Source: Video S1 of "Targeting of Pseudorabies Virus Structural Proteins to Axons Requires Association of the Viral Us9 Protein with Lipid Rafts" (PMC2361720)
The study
The authors study how PRV structural proteins are sorted within infected neurons, and examine the small viral membrane protein Us9 and its relation to lipid rafts. They use PC12 cells, a rat pheochromocytoma line that grows neurites and takes on many features of sympathetic neurons when treated with nerve growth factor.

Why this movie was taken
It is part of testing whether differentiated PC12 cells are a suitable model for this work. One differentiated cell, with a cell body and several neurites, was infected at low multiplicity (0.1) with PRV GS443, which has Us9 and expresses GFP fused to the capsid protein VP26; green puncta are viral capsids. Filming began about 12 h after infection. The cell was chosen for its many neurites; most have 1–3. Single panel, live confocal; each frame is a 2D projection of about 15 optical sections 0.5 µm apart, 6.36 s per frame, about 13.5 min in total. Clock at top left; scale bar 25 µm.

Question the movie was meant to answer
Where are the capsids in the cell body and neurites, and do they move, and if so in which direction?

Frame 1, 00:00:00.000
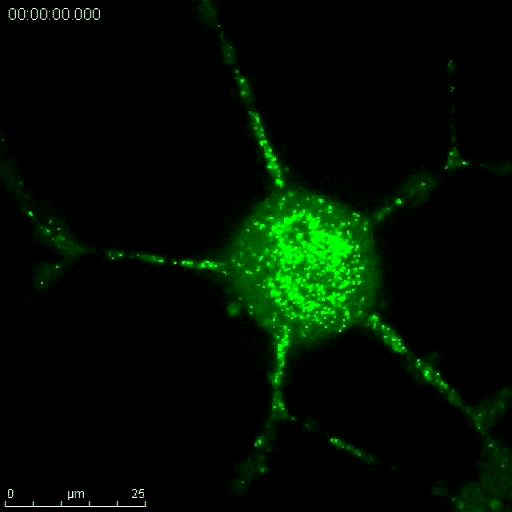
This PC12 cell is well into a productive PRV infection and has already loaded its neurites with capsids. At low multiplicity few virions would have entered, so the hundreds of VP26-GFP puncta must be mostly progeny. In other herpesvirus infections, capsids assemble and package DNA in the nucleus, cross its envelope, and acquire tegument and a membrane envelope in the cytoplasm. They travel long distances on microtubules: kinesins generally carry them outward where plus ends point distally, dynein back toward the soma. In neurons, PRV needs Us9 to enter axons efficiently, and this strain has it, so the movie tests whether an NGF-differentiated PC12 cell supports that transport.

Capsids crowd the middle of the cell body, probably in and around the nucleus, though the projection superimposes nuclear and overlying cytoplasmic particles. Sparser puncta dot the peripheral cytoplasm, while the soma's diffuse haze is probably VP26-GFP not resolved as capsids. All five neurites contain puncta, in near-continuous files in several proximal shafts and more scattered beyond branch points, so export is not restricted to one process. The uneven spacing could reflect transport in progress, stalling or local accumulation; one frame cannot distinguish these or give direction.

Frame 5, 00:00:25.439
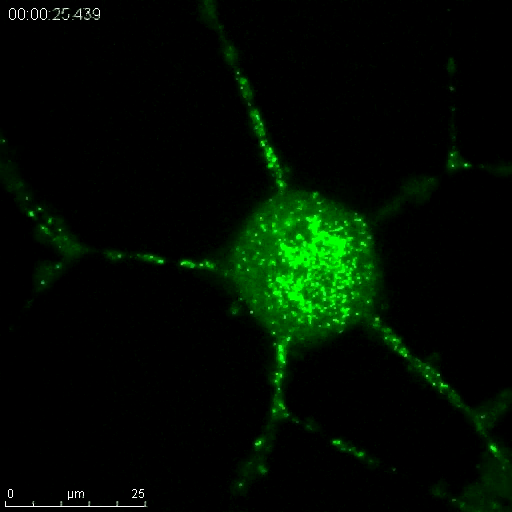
Capsid behaviour in the neurites is mixed: most particles stay put for tens of seconds while a few travel. In the lower-right neurite, which leads to a broad, faint expansion, a bright punctum appears short of the branch point, then just past it, then at the base of the expansion. If it is one particle, it covers about 11 µm in 13 s, at 0.7-1.1 µm/s, which is too fast and directed for diffusion of something this large and fits kinesin-driven outward transport. By contrast, capsids at other branch points and in the left neurite's clusters barely shift, so they are probably paused or detached from active motors.

The faint neurite, whose swollen shaft continues to a far branch point, loses its proximal puncta. They fade in place together with the shaft's diffuse signal, as does a small bleb beside the soma, so these structures probably left the imaged depth rather than being cleared. Somatic capsids rearrange locally but are too crowded to follow, and no convincing retrograde run is visible yet.

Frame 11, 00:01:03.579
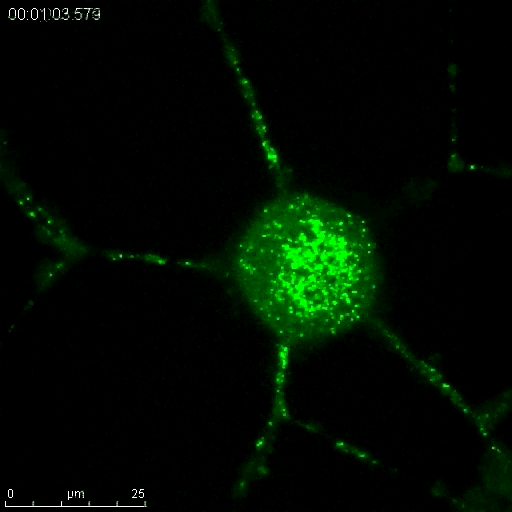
Most capsids in the neurites remain parked, but a few now shift, and one heads briefly toward the soma. In the left neurite's lower arm, a bright VP26-GFP punctum in the swelling moves about 1.7 µm inward within 13 s and then stops, while the swelling and a neighbouring punctum stay in place. A short dynein-driven pull could do this, although slipping or tethered recoil is also possible. Clusters in the left shaft and lower side branch keep nearly the same positions for almost 40 s, supporting long pauses. The central somatic mass keeps its broad outline, as expected if many of its capsids are confined in or around the nucleus.

Capsids seem to empty from the bases of the upper, left and lower-right neurites, but they dim together with the diffuse signal and without a matching distal build-up. The sloping neurite roots have probably left the imaged depth, so this is not evidence of a wave of export.

At the far branch point of the faint neurite, one capsid creeps about 1 µm outward along the arm that ends in a faint swelling, and another appears a few micrometres up the other arm.

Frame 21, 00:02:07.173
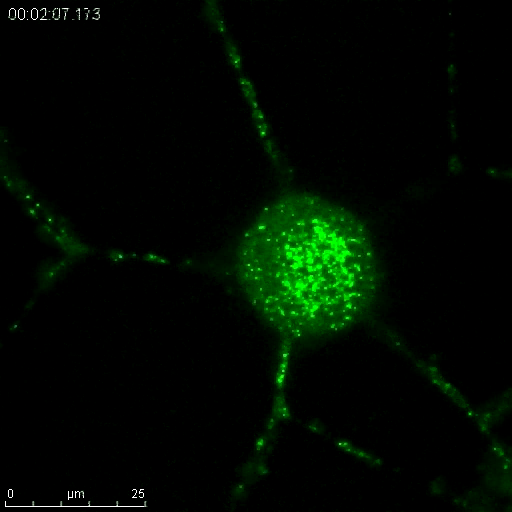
A capsid is working its way outward along one arm of the faint neurite, the one ending in a faint swelling, and is gradually speeding up. It gains nearly 4 µm on the branch point, which itself stays put along that axis, so movement of the whole neurite does not explain the gain. The average of about 0.06 µm/s is over tenfold slower than the earlier run, probably because kinesin-driven steps alternate with pauses or opposing dynein pulls. The lower-right neurite is faster: two capsids run toward and past its branch point at about 0.2 µm/s.

In the lower neurite's shaft, the dense capsid file also shifts outward while individual puncta trace slanting paths, so slow outward movement close to the soma is likely, even though its root is dimming. Capsid clusters in the left shaft and lower side branch mostly hold position after more than a minute, strengthening the case for long stalls.

Capsids at the base of the upper neurite stay bright, then vanish within about 13 s as the top of the soma also dims, again pointing mainly to focal drift rather than export. No retrograde run can be traced securely.

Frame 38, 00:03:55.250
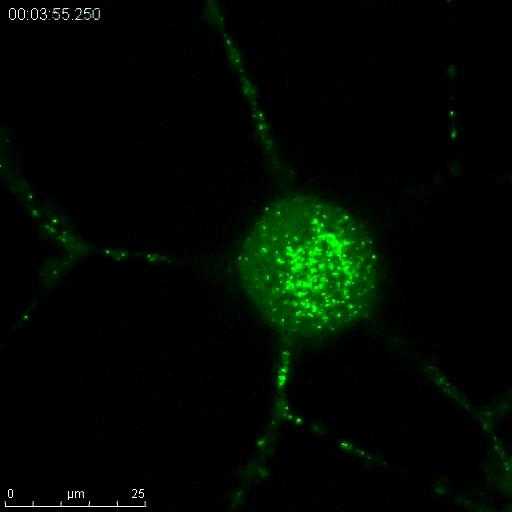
Capsids in this PC12 cell are now entering side branches, still heading mainly outward and slowly. At the lower branch point, a bright VP26-GFP spot gathers, then moves into the side branch, gaining about 3 µm in roughly a minute while the clusters farther along that branch stay in place. That suggests a stalled capsid re-engaging a microtubule, probably through kinesin, although Us9's role cannot be judged without a mutant. In the upper neurite, another capsid runs about 8 µm outward at roughly 0.1 µm/s, past parked neighbours.

The faint neurite supplies both arms. The capsid followed earlier leaves the field along the swollen arm. In the other arm, a capsid appears beyond the branch point and advances about 5 µm in 32 s, near 0.15 µm/s, and a second then appears behind it.

In the left neurite's lower arm, a punctum shifts inward in two steps, about 1 µm and then 1.4 µm, while the structure around its old position stays put. This is a short retrograde movement, possibly dynein-driven, though too small to show sustained transport to the soma.

The central somatic mass persists. Puncta thin out near the soma edge and neurite roots, but focal drift or bleaching could explain this.

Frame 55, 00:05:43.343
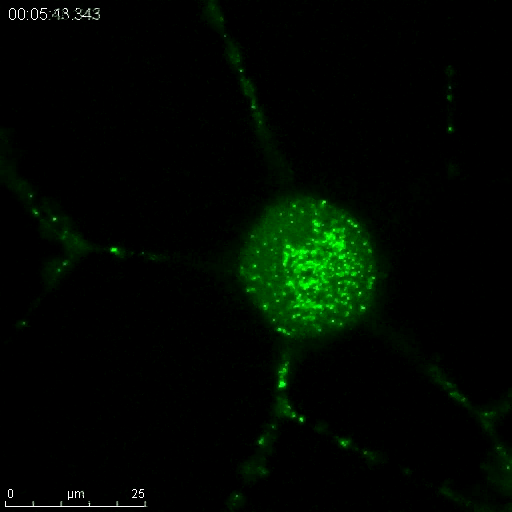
Capsids on the left shaft now show that outward runs and parking can occur side by side. A bright VP26-GFP punctum partway along the shaft travels about 5.5 µm in 19 s, roughly 0.3 µm/s, with an intermediate position between, and draws level with and just beyond a capsid that has rested there for minutes. This fits kinesin-driven transport, and the parked capsid does not block it.

Other outward runs accompany it. A capsid in the lower-right neurite covers about 10 µm in roughly 95 s, and one in the left neurite's lower arm gains between 4 and 5 µm in about a minute. The capsid that entered the lower side branch has gained only about 0.5 µm, so its advance has nearly stalled, and clusters beyond it still hold. In the faint neurite, a leading punctum gains 2-3 µm outward while the one behind it gains about 1 µm.

The punctum that moved inward in the left neurite's lower arm rests for about 45 s and then steps about 1.2 µm back outward, so it switches direction, as expected if opposing motors or elastic tethering act on it.

Capsids again stud the soma's rim, so bleaching did not explain their earlier thinning. Cytoplasmic movement or focal drift could both bring them back into view.

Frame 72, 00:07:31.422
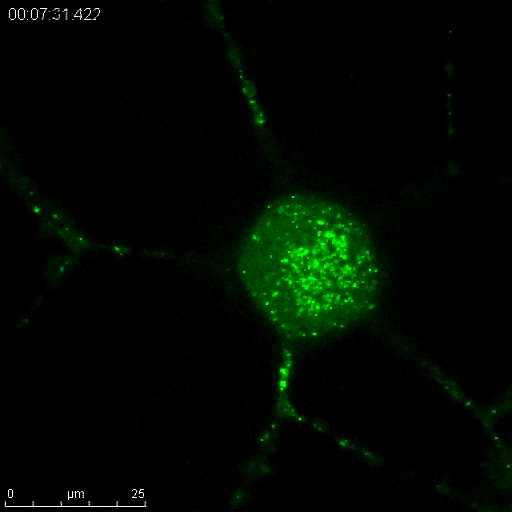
Capsids in this cell keep alternating runs and pauses, and the clearest tracks lead outward. Far along one arm of the faint neurite, a leading punctum already about 14 µm beyond the branch point advances another 8 µm in 32 s (about 0.25 µm/s), then nearly stops, fitting kinesin-driven transport followed by a pause. The punctum behind it makes a shorter advance of about 2 µm.

The capsid that had just reached the resting spot on the left shaft keeps going. It moves beyond the spot and is recorded within about 19 s as a streak reaching the fork, as expected if it moved while the optical sections were being collected. The dimmer resting spot remains where it was, so it is probably a separate parked capsid being overtaken. Further puncta then approach from closer to the soma and merge with the same spot or pass it.

Capsids also accumulate in the proximal upper neurite and persist there for about a minute. New arrivals from the soma are plausible, but focal drift cannot be excluded. The lower side-branch cluster still holds, and the central somatic mass persists.

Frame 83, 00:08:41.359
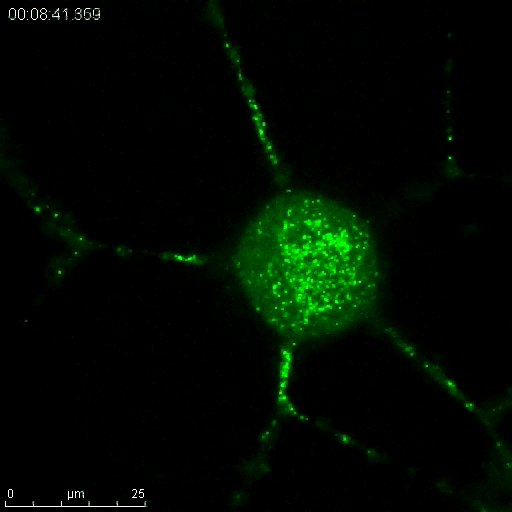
Capsids keep feeding outward along the same arm of the faint neurite. A VP26-GFP punctum just beyond the branch point gains roughly 3-4 µm in 25 s, about 0.14 µm/s, while another stays near its former place. Their succession supports repeated use of this route, probably a microtubule bundle, with kinesin-driven runs slowed by pauses or opposing dynein.

On the left shaft, a capsid draws away from the resting spot, at first slowly and then faster, and gains 4 to 5 µm toward the fork in under a minute. The dimming at that spot is therefore an outward departure, with the parked capsid left behind. In the lower side branch, a faint punctum crosses about 4 µm to the first of the long-lived clusters, which still hold.

Capsids also reappear in the bases of the upper, left and lower-right neurites, brightening together over the last 25 s or so. No packets can be followed out of the soma and the distal left clusters barely move, so these proximal files were probably there already and have come back into the imaged depth. This weakens new export as the explanation for the earlier upper-neurite build-up. The central somatic mass remains densely loaded.

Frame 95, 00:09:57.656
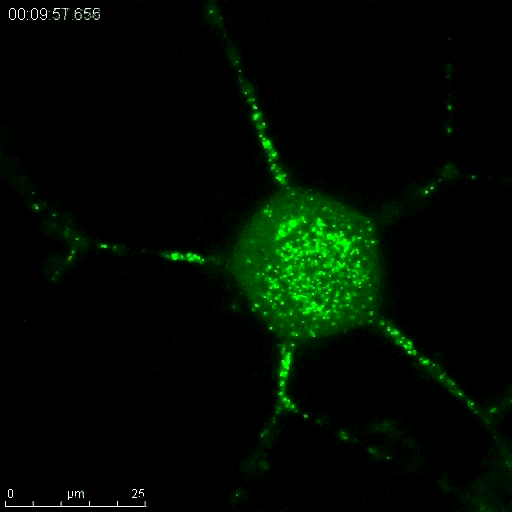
Capsids continue to run outward past parked ones. On the left shaft, a VP26-GFP punctum leaves the proximal cluster and covers about 6 µm toward the fork in the last 13 s, over 0.4 µm/s, ending beyond the old resting spot. An earlier one may have covered the same stretch at about 0.7 µm/s. In the faint neurite, a capsid leaves the branch point, reaches one that has parked in the arm and continues beyond it, gaining about 8 µm in half a minute, while the parked one shifts only about 1 µm. Another capsid moves a few micrometres into the other arm. In the lower side branch, a punctum passes the far cluster, which itself holds. These speeds fit kinesin-driven transport, and the passing suggests that a stalled capsid does not close the route.

Two capsids also emerge in the faint neurite's shaft, between soma and branch point. They brighten almost in place while the upper and lower-right neurite roots fill in, so a shift in imaged depth is likely, although one of them then starts to move outward. The same shift may expose the dense clump at the edge of the central somatic mass, perhaps a group of nuclear capsids.

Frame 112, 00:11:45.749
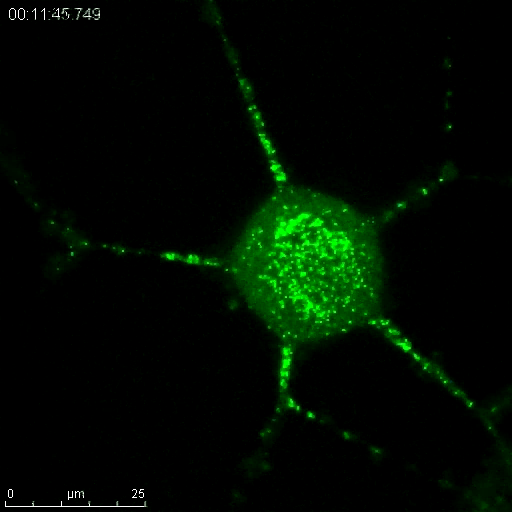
Capsids make several long outward runs over this interval, although many others stay parked. In the lower side branch, a VP26-GFP punctum beyond the long-lived clusters travels about 9 µm outward in 25 s, nearly 0.4 µm/s. On the left shaft, one capsid runs several micrometres into the fork at about 0.25 µm/s and another follows at about 0.1 µm/s. In the faint neurite, the capsid that overtook the parked one gains a last 2 µm within seconds and then stays put for the rest of the interval, and a second moves about 2 µm along the shaft toward the branch point. Kinesin-driven runs thus alternate with pauses of a minute or more. Beyond the left fork, puncta also move a few micrometres outward along the lower arm before disappearing. No clear retrograde run appears.

Capsids now line the faint neurite from its root to its branch point, and others fill the left neurite's root. The most proximal ones brighten almost in place, so the roots have probably re-entered the imaged depth rather than received a wave of export.

The clump at the edge of the central somatic mass enlarges and brightens. Focal shift probably contributes, though continuing capsid assembly or clustering, perhaps in the nucleus, remains possible without a nuclear marker.

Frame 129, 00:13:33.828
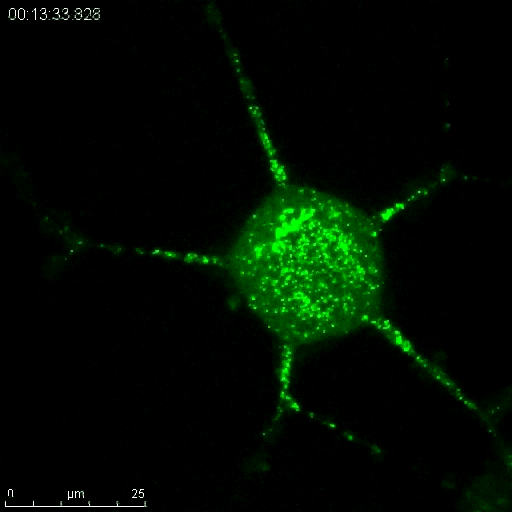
Capsids remain loaded in every neurite to the end of filming, many parked and some still running outward. In the lower side branch, a VP26-GFP punctum separates from a proximal spot and advances about 4 µm over roughly 75 s, stopping between two long-lived clusters. A capsid also slips from the faint neurite's branch point into the arm ending in the faint swelling and stops 2-3 µm along it, the same arm used at the start of filming. In that neurite's other arm, a long-parked capsid restarts and gains about 5 µm in half a minute, so a stall can be reversible.

The faint neurite's root fills with a dense cluster while its distal arm and the left fork dim. The imaged depth has probably risen along the sloping neurites, so a burst of export is not needed, though some local accumulation is possible. The somatic clump stays compact and bright, with smaller ones beside it.

Over 13.5 min outward shifts greatly outnumber inward ones, and the inward movements seen were short steps of about 1-2 µm in one arm of the left neurite. This supports differentiated PC12 cells as a transport model, but does not test Us9's role.

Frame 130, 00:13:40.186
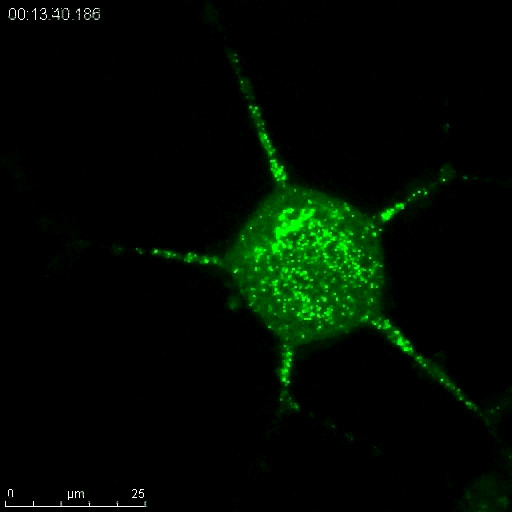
Capsids make no traceable run in these last 6 s; most appear to stay parked while the outer parts of several neurites drop out of the imaged depth. The VP26-GFP clusters in the lower side branch dim sharply, but their faint remnants keep the same positions, and the left fork and the faint neurite's distal arm fade with them. Dynein-driven clearance would have had to sweep several branches at once and brighten the shafts behind them, which does not happen, so this supports the earlier reading of a rising focal plane over sloping neurites.

Proximal files hold their spacing, and the capsid that recently entered the faint neurite's other arm stays put, so its run has paused. Peripheral somatic puncta reshuffle, and one brightens near the left neurite's root, but its origin is unknown. The bright somatic clump persists, consistent with a group of confined capsids, possibly nuclear.

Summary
This PRV-infected PC12 cell makes many VP26-GFP-labelled capsids and moves some along its neurites by intermittent, mainly outward transport. In other herpesvirus infections, capsids assemble in the nucleus, and kinesin and dynein carry particles along microtubules. Motors, microtubules, nucleus and envelopes are unlabelled here.

At 0:00 capsids crowd the middle of the soma and occupy all five neurites, so loading came before filming. Many then stay parked: clusters in the left shaft and lower side branch hold position for minutes. Others run outward past them throughout, at about 0.7-1.1 µm/s by 0:25, 0.3 µm/s just before 5:43, 0.25 µm/s near 6:10 and 0.4 µm/s around 9:57, with slower creeping between.

Capsids vanish from most neurite roots by 2:07 and return by 9:57, while the distal neurites fade by 13:40. The diffuse signal changes with them, so this probably reflects drifting imaged depth rather than waves of export or clearance. Capsids close to the soma in the lower neurite probably crept outward early on, but no burst of export from the soma could be followed.

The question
The movie answers most of this. Location is clear: capsids are dense in the central soma, sparser in peripheral cytoplasm and present in every neurite, including beyond branch points (0:00, 2:07, 9:57). Nuclear and overlying cytoplasmic capsids cannot be separated in projection.

Movement is clear too, although many capsids are paused. Capsids can be followed outward in all five neurites, and outward shifts outnumber inward ones roughly ten to one. The clearest inward movements were short steps of 1-2 µm in the left neurite's lower arm (before 1:03 and near 3:55), one of which later partly reversed. Wild-type PRV in cultured sympathetic axons also moves almost exclusively outward, at speeds up to several µm/s (PMC7010296). At 6.36 s per frame such fast runs would be missed in either direction, so the ratio applies to slower movement. Us9's role is untested here.

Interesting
1. One capsid on the left shaft stays parked for most of the movie while others catch up with it and pass, and the same happens in the faint neurite and lower side branch. Parked capsids may lack active motors or sit on separate microtubules rather than mark a local blockage. Confidence: moderate for passing, low for cause. Test: faster single-plane imaging with labelled motors and microtubules.

2. Capsids enter both arms of the faint neurite: one is already moving in the swollen arm at 0:00 and others enter later, and at least four enter the other arm. Any bias between arms cannot be judged from so few tracks. Confidence: moderate for use of both arms, low for bias. Test: count branch choices across cells, then stain microtubule modifications.

3. A compact capsid clump is evident by 9:57 and larger at 13:40. At 0:00, when neurite roots were also in view, that part of the mass was dense but less compact, so real reorganisation is possible. It could be a nuclear assembly site or a cytoplasmic cluster. Confidence: high that it appears, low for identity. Test: stable-focus 3D imaging with nuclear-envelope and Golgi markers, then correlative electron microscopy.

